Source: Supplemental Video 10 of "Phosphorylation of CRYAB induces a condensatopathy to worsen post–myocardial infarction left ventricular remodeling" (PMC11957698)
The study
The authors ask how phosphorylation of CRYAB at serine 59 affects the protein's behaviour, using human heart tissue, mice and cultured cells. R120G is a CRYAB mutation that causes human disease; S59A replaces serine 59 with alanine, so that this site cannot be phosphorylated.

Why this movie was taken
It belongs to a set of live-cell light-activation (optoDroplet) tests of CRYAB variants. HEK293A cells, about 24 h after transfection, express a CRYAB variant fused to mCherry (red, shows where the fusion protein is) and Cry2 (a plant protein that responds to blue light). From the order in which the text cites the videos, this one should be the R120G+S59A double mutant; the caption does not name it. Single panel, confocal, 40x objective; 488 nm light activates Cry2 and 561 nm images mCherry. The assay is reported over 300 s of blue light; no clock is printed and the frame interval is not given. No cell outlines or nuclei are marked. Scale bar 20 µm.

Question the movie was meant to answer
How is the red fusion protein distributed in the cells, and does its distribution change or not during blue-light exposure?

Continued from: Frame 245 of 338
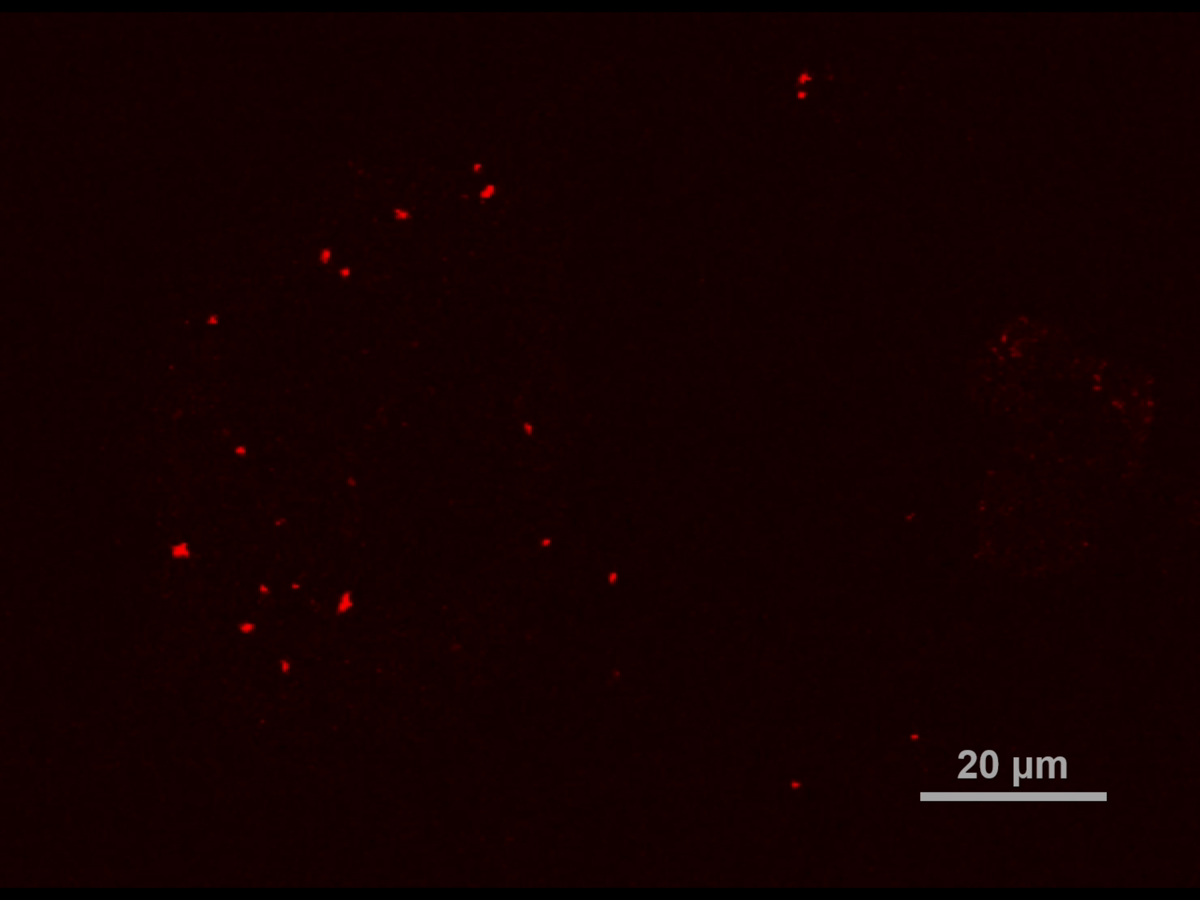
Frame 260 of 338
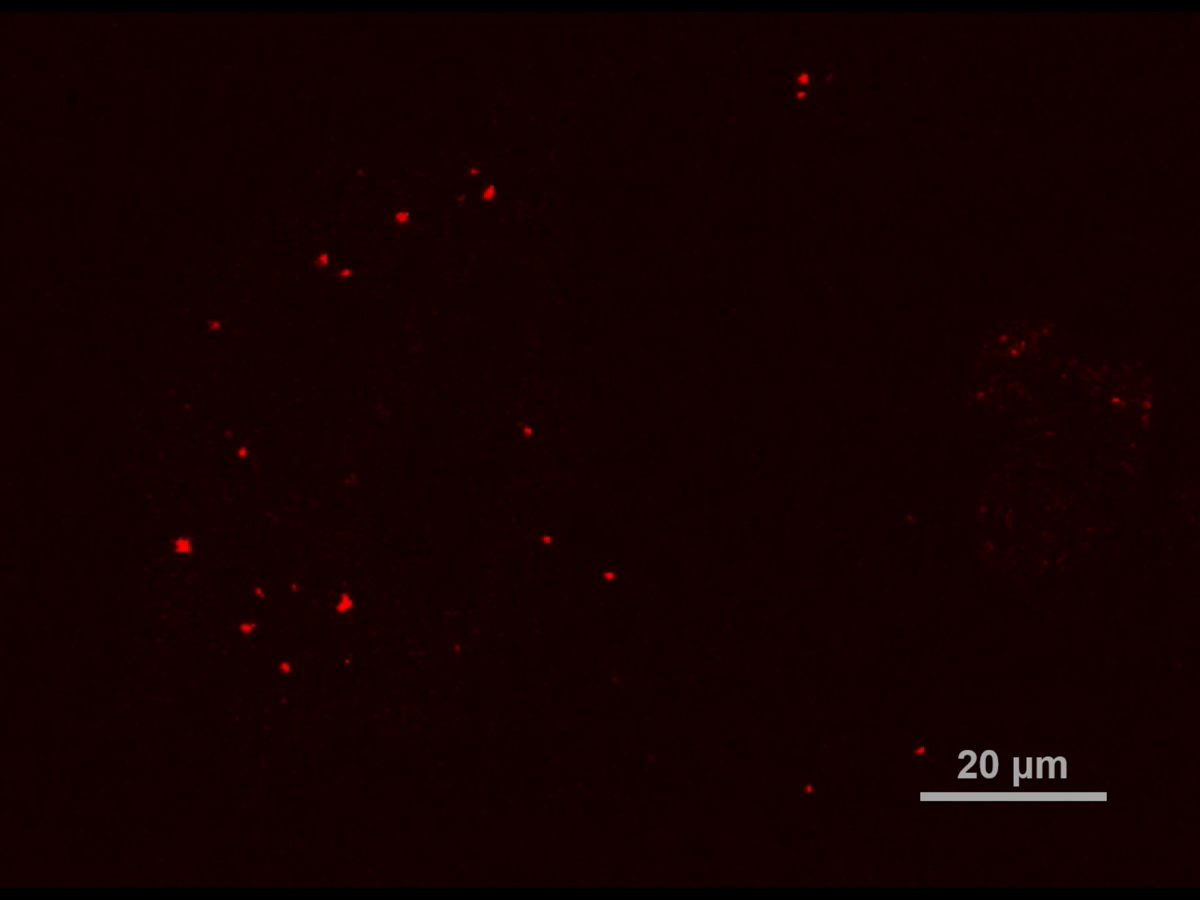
The fusion protein stays in its existing assemblies, with no droplet wave though roughly three quarters of the movie has passed. The cytoplasmic pool has not visibly drained either, so nothing suggests transfer from pool to foci; a pool below its condensing threshold, or protein already locked in the foci, could explain that.

Movement is clearest among outlying bodies. The two isolated foci near the scale bar end about 1.5 µm away, while the outer one right of the large cell moves about 0.7 µm outward and then about 1 µm back. Such a reversal fits local agitation better than directed transport, and because these bodies lie beyond the large cell's outline it says little about that cell's cytoplasm.

The largest focus goes from angular to smoother, then blocky, again without holding a round form. The upper-edge focus and its companion remain about 2.8 µm apart and the isolated pair about 1.7 µm, without merging.

A faint spot below the lower group brightens and then weakens, another appears nearby only at the end, and inner ones fade or return, as expected from movement through focus. The smaller cell's puncta redistribute but stay fine.

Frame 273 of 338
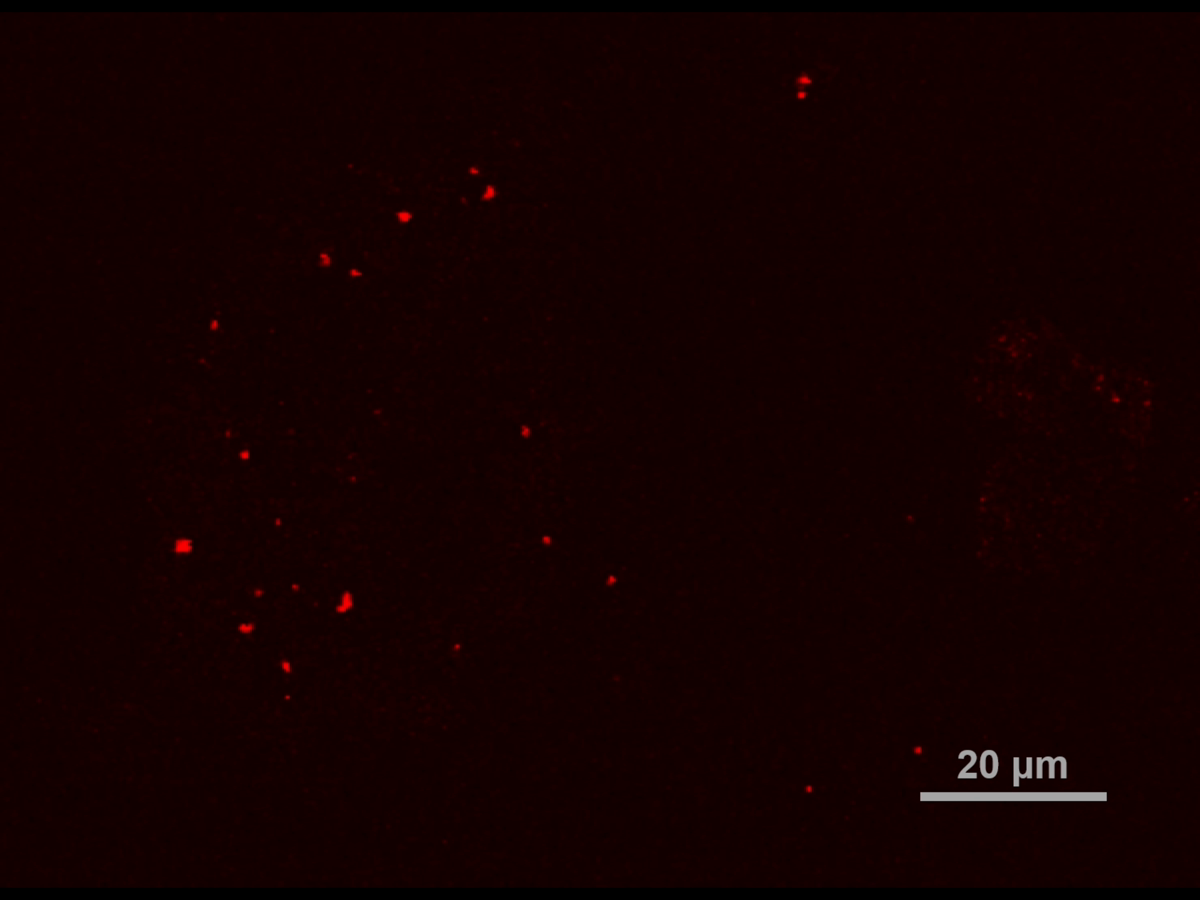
The fusion protein stays in its existing assemblies, and the most recruitment-like change is a scatter of weak puncta inside and along the left of the large cell. Several become visible together in a single step. Light-driven clustering from the dilute pool could produce this, but a faint spot below the lower group fades at the same step and the smaller cell's brighter puncta dim, so a slightly different optical slice is likelier. Their persistence afterwards means little, because the image is then held.

Cytoplasmic jostling is modest. One upper-left focus moves about 1 µm away from its neighbour, widening that gap from about 2.8 to 3.5 µm, while most others shift by 0.5 µm or less. The upper-edge focus and its companion remain about 2.9 µm apart and the isolated pair about 1.6 µm, without merging.

The largest focus stays blocky, and the elongated lower one becomes longer and bent. Neither rounds up, which still fits clustered or poorly relaxing material, though reorientation could change these outlines too.

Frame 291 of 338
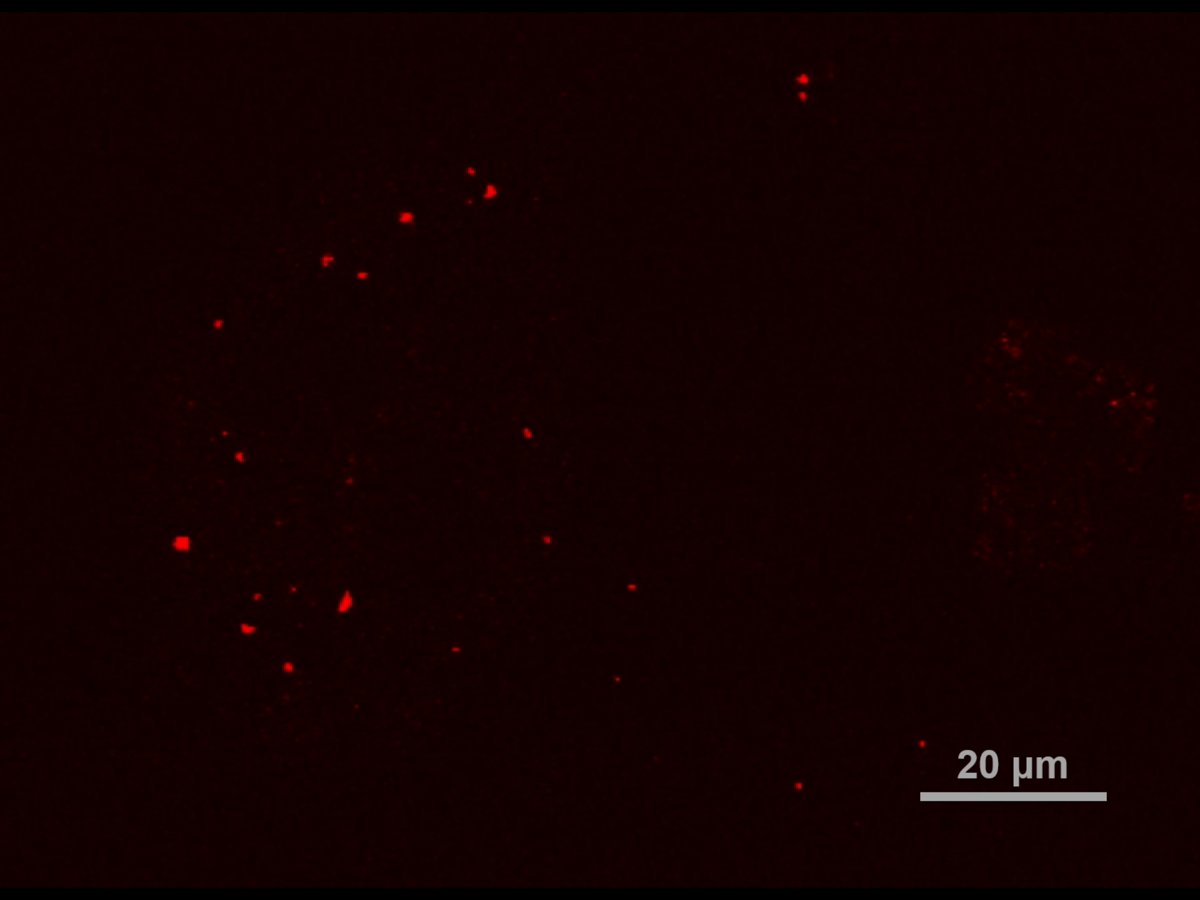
The fusion protein remains in its existing assemblies, and most of last interval's weak puncta prove transient. Those inside and along the left of the large cell mostly fade or vanish, supporting passage through the optical slice over light-driven recruitment.

Movement is clearest at the periphery. The outer focus right of the large cell moves outward in three successively smaller steps, about 2.4 µm in all, dimming at the end. This consistent direction fits transport or local flow better than random jostling. One isolated focus near the scale bar appears about 4 µm away for a single image, then back close to its old site. If it is the same body, it is only weakly tethered there. Within the cell, one upper-left focus moves about 0.8 µm further from its neighbour, to about 4 µm.

The largest focus briefly rounds, then turns blocky again, while the elongated lower one straightens into a wedge without clear growth. The upper-edge focus and its companion stay about 3 µm apart and the isolated pair about 1.7 µm, without merging. The smaller cell's puncta remain fine.

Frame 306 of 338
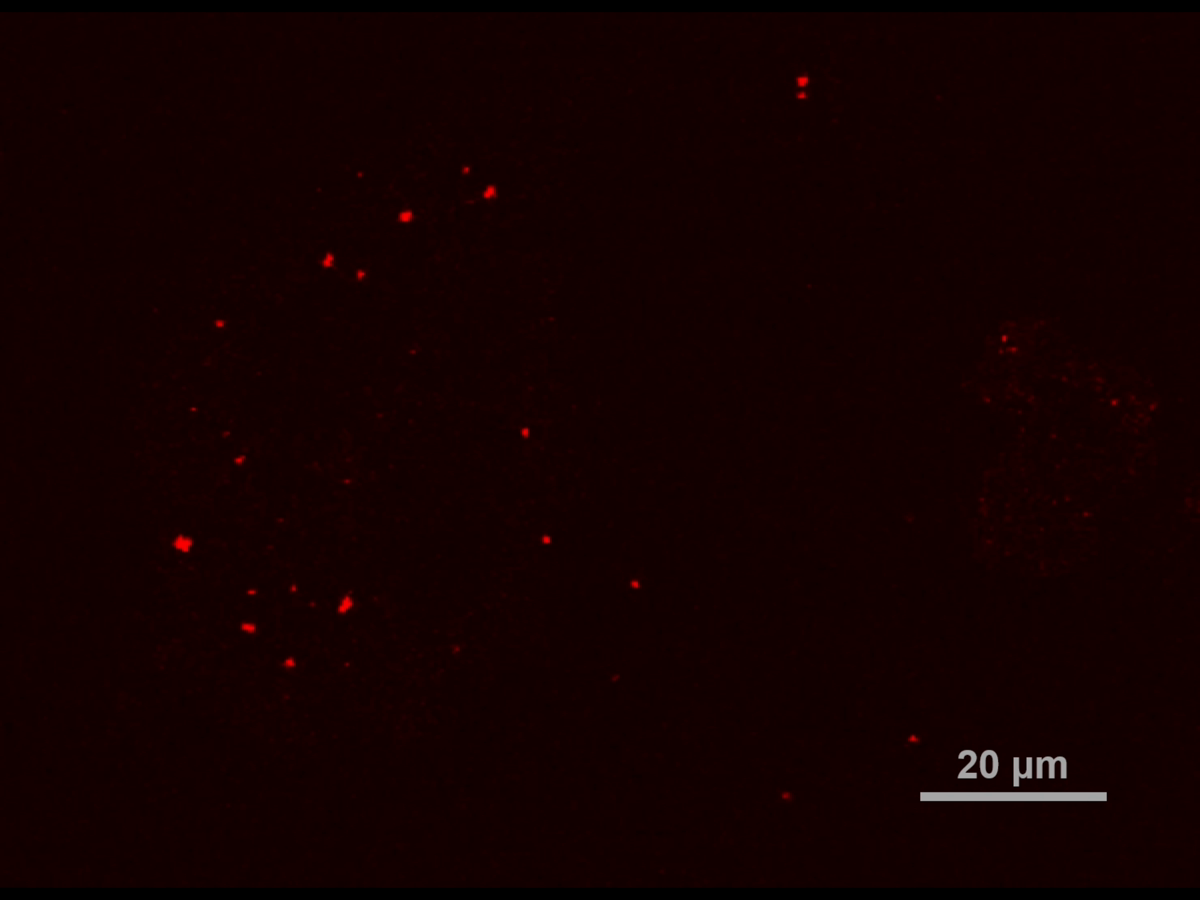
The fusion protein stays in its existing assemblies, with no clear light-driven droplet population even this late. Changes arrive in two visible steps. A weak punctum above the upper arc shows faintly at the first and sharpens at the second, and a few inside and left of the large cell become clearer at the second. Others below the lower group dim, so passage through focus still explains these better than recruitment.

Inside the cell, a small focus in the lower group moves about 1.8 µm at the first step and about 1 µm back at the second, as local agitation would produce. The outer focus right of the large cell barely moves, then shifts about 0.7 µm outward and brightens again. Its steady outward run has slowed, which weakens the case for sustained transport. The two isolated foci near the scale bar end about 1.2 and 1.7 µm away, mostly at the last step, consistent with loose tethering.

The largest focus turns from blocky to lobed, so it again keeps no relaxed round form. The upper-edge focus and its companion part slightly, from about 3 to 3.5 µm; the isolated pair remains two bodies about 1.6 µm apart. The smaller cell's puncta redistribute but stay fine.

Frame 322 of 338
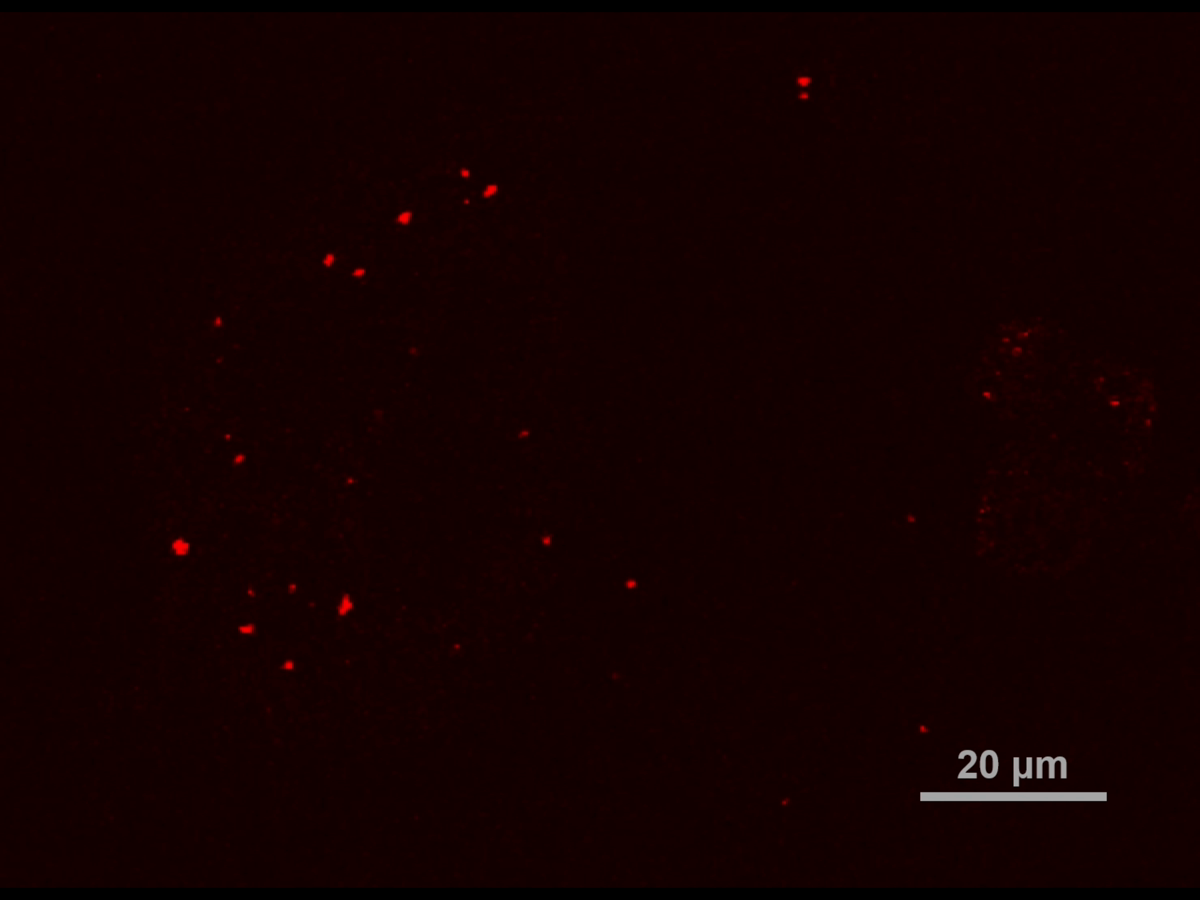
The fusion protein stays in its existing assemblies, with no new droplet population near the end of the exposure. Weak puncta come and go instead. The one that had sharpened above the upper arc is gone at the first of two visible steps, so it was not a lasting condensate. One on the left vanishes then and reappears at the second, while a second inner spot shows only between the steps. This again fits passage through the optical slice better than recruitment.

The largest focus goes from lobed to smooth oval, then compact and roughly rounded. It has lost such forms before, so this is not yet liquid relaxation; the elongated lower focus stays irregular.

The isolated focus above the scale bar moves about 1.5 µm the same way over both steps, suggesting local flow or transport, though it lies outside the large cell's outline; most others barely shift. The upper-edge focus and its companion stay about 3.3–3.5 µm apart with their faint third neighbour visible again, and the isolated pair stays separate. The smaller cell's puncta brighten in places along its edge but remain fine.

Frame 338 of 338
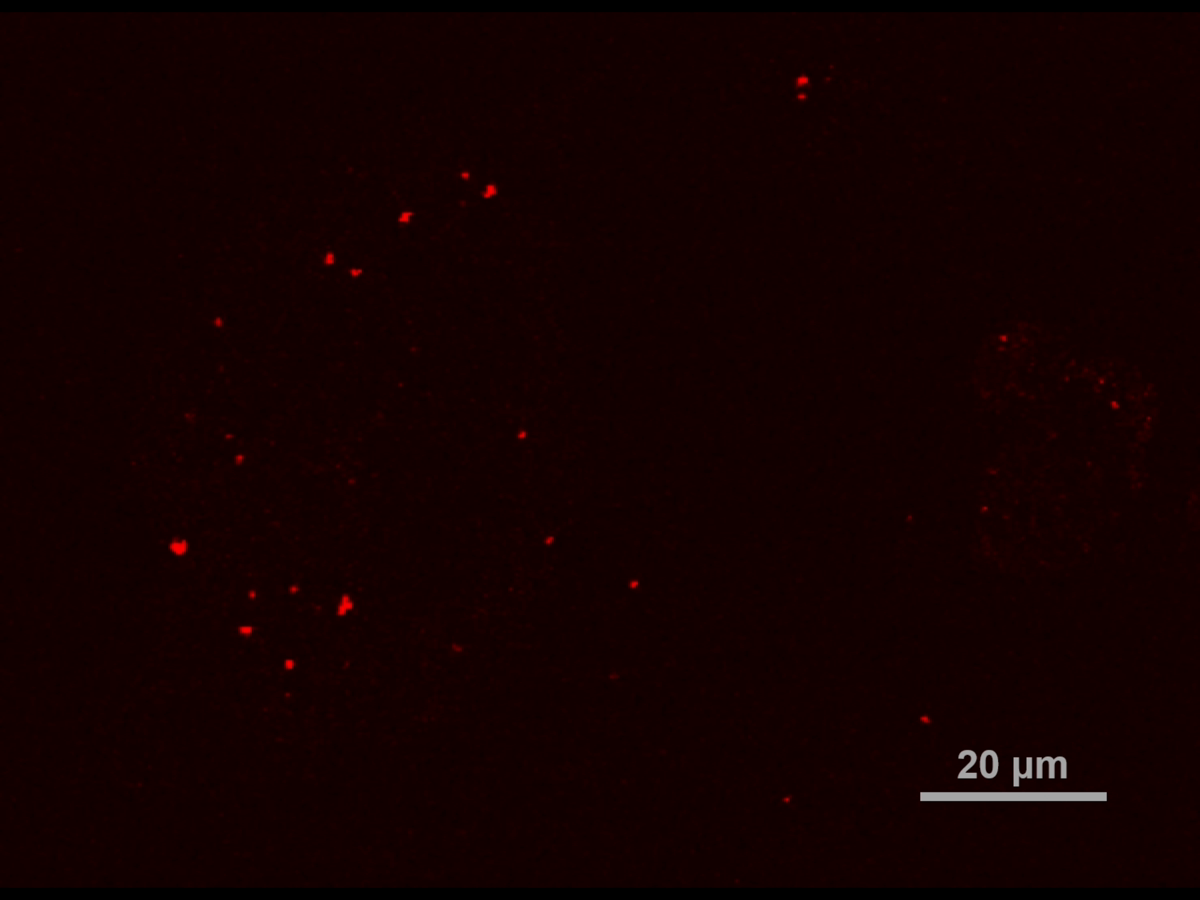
The fusion protein ends the movie in essentially the assemblies where it began, with no light-driven wave of new droplets and no sustained growth. In the single visible step of this interval, the largest focus loses its roughly rounded outline and becomes notched, and the elongated lower one becomes more clearly lobed. Rounding has again failed to last, which fits clustered or poorly relaxing material better than freely flowing liquid, though outlines this close to the resolution limit prove little.

The isolated focus above the scale bar moves about 1 µm while most others barely shift. The upper-edge focus and its companion, and the isolated pair, remain separate. One right-hand focus brightens, while an inner punctum and the faint third spot at the upper edge fade; the smaller cell's fine puncta also redistribute, all consistent with movement in depth.

The presumed blue-light exposure therefore brings little visible redistribution here, and the cytoplasmic pool is not drained into foci. A pool below its condensing threshold, already-locked protein or weak Cry2 activation could each explain that; attributing it to S59A needs R120G alone at matched expression.

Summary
CRYAB forms exchanging oligomers, and R120G disturbs their assembly. Cry2 should add light-driven self-association, gathering dilute fusion protein into droplets if enough mobile protein is available. Here one large cell already holds mCherry-marked foci at the first frame, in cytoplasm with a very faint diffuse pool; averaged images show that pool thinning over about three rounded areas, probably nuclei. A smaller cell carries fine puncta. The movie contains only about 45 separate images, each held for several frames, so it may not span the reported 300 s and frame numbers are safer than seconds.

From frame 1 to 92 the foci persist and a few move by 1–3 µm. At frame 93 both cells change in one step: outlying foci are displaced about 4–5 µm in mixed directions, the smaller cell shifts about 1.2 µm, and foci and pool in the large cell both dim by about a quarter. A recording gap or a change of focal plane is the likeliest cause. Afterwards most foci move only 0.1–0.3 µm per image, the upper ones drift back over roughly the next 120 frames, and several outlying bodies return near the end. Weak puncta come and go throughout, probably by crossing the optical slice. Neighbouring foci show no merger, and the smaller cell's puncta do not coarsen.

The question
The fusion protein is concentrated in discrete foci over a faint cytoplasmic pool, and blue light causes little visible redistribution. Frames 1, 176, 260 and 338 show largely the same foci. The number of countable foci does not rise, tracked foci keep their brightness apart from the frame 93 dip, and the pool shows no steady loss. The same count in another movie of this set rises from none to nearly 90 as a diffuse protein condenses, so a comparable wave would have been noticed.

The movie answers the descriptive question clearly at this resolution, for one field and one optical slice. It only partly tests condensation, because light onset is unmarked, Cry2 activation is not verified, the brightest foci are clipped at the display maximum, so modest growth could be hidden, and images are few. It cannot assign the result to S59A without R120G alone at matched expression; the variant's identity is itself inferred.

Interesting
1. The foci dominate the visible signal and the larger ones never stay round. They could be gel-like or clustered CRYAB, but mCherry fluorescence persists in lysosomes [PMC3931630], so some could be lysosomes. The largest is only about 2 µm wide and barely resolved, so its shape changes are weak evidence, and its identity is unknown. Photobleaching recovery, lysosome and aggresome markers, and an mCherry-Cry2 control would separate these.

2. Some bodies wander and return. The outer focus right of the large cell lies about 4 µm inward after frame 93 and is back near its first site at frame 338; the two near the scale bar also end close to where they began. All three lie outside the large cell's visible outline, so they may sit in thin or untransfected neighbours or be debris. The positions are fairly certain, the mechanism a guess. Fast volumetric tracking with membrane markers would show what holds them; microtubule and actin drugs would then test transport.

3. The smaller cell carries many fine puncta but no large foci, although its mean signal per area in this slice is at least comparable to the large cell's. Low expression is therefore not a sufficient explanation. The puncta may mark vesicles or membrane, or the slice may cut this cell at another height. The difference is clear, but rests on one cell and on clipped foci. Focus size against total mCherry per cell through its full depth, with membrane and endosome markers, would help.

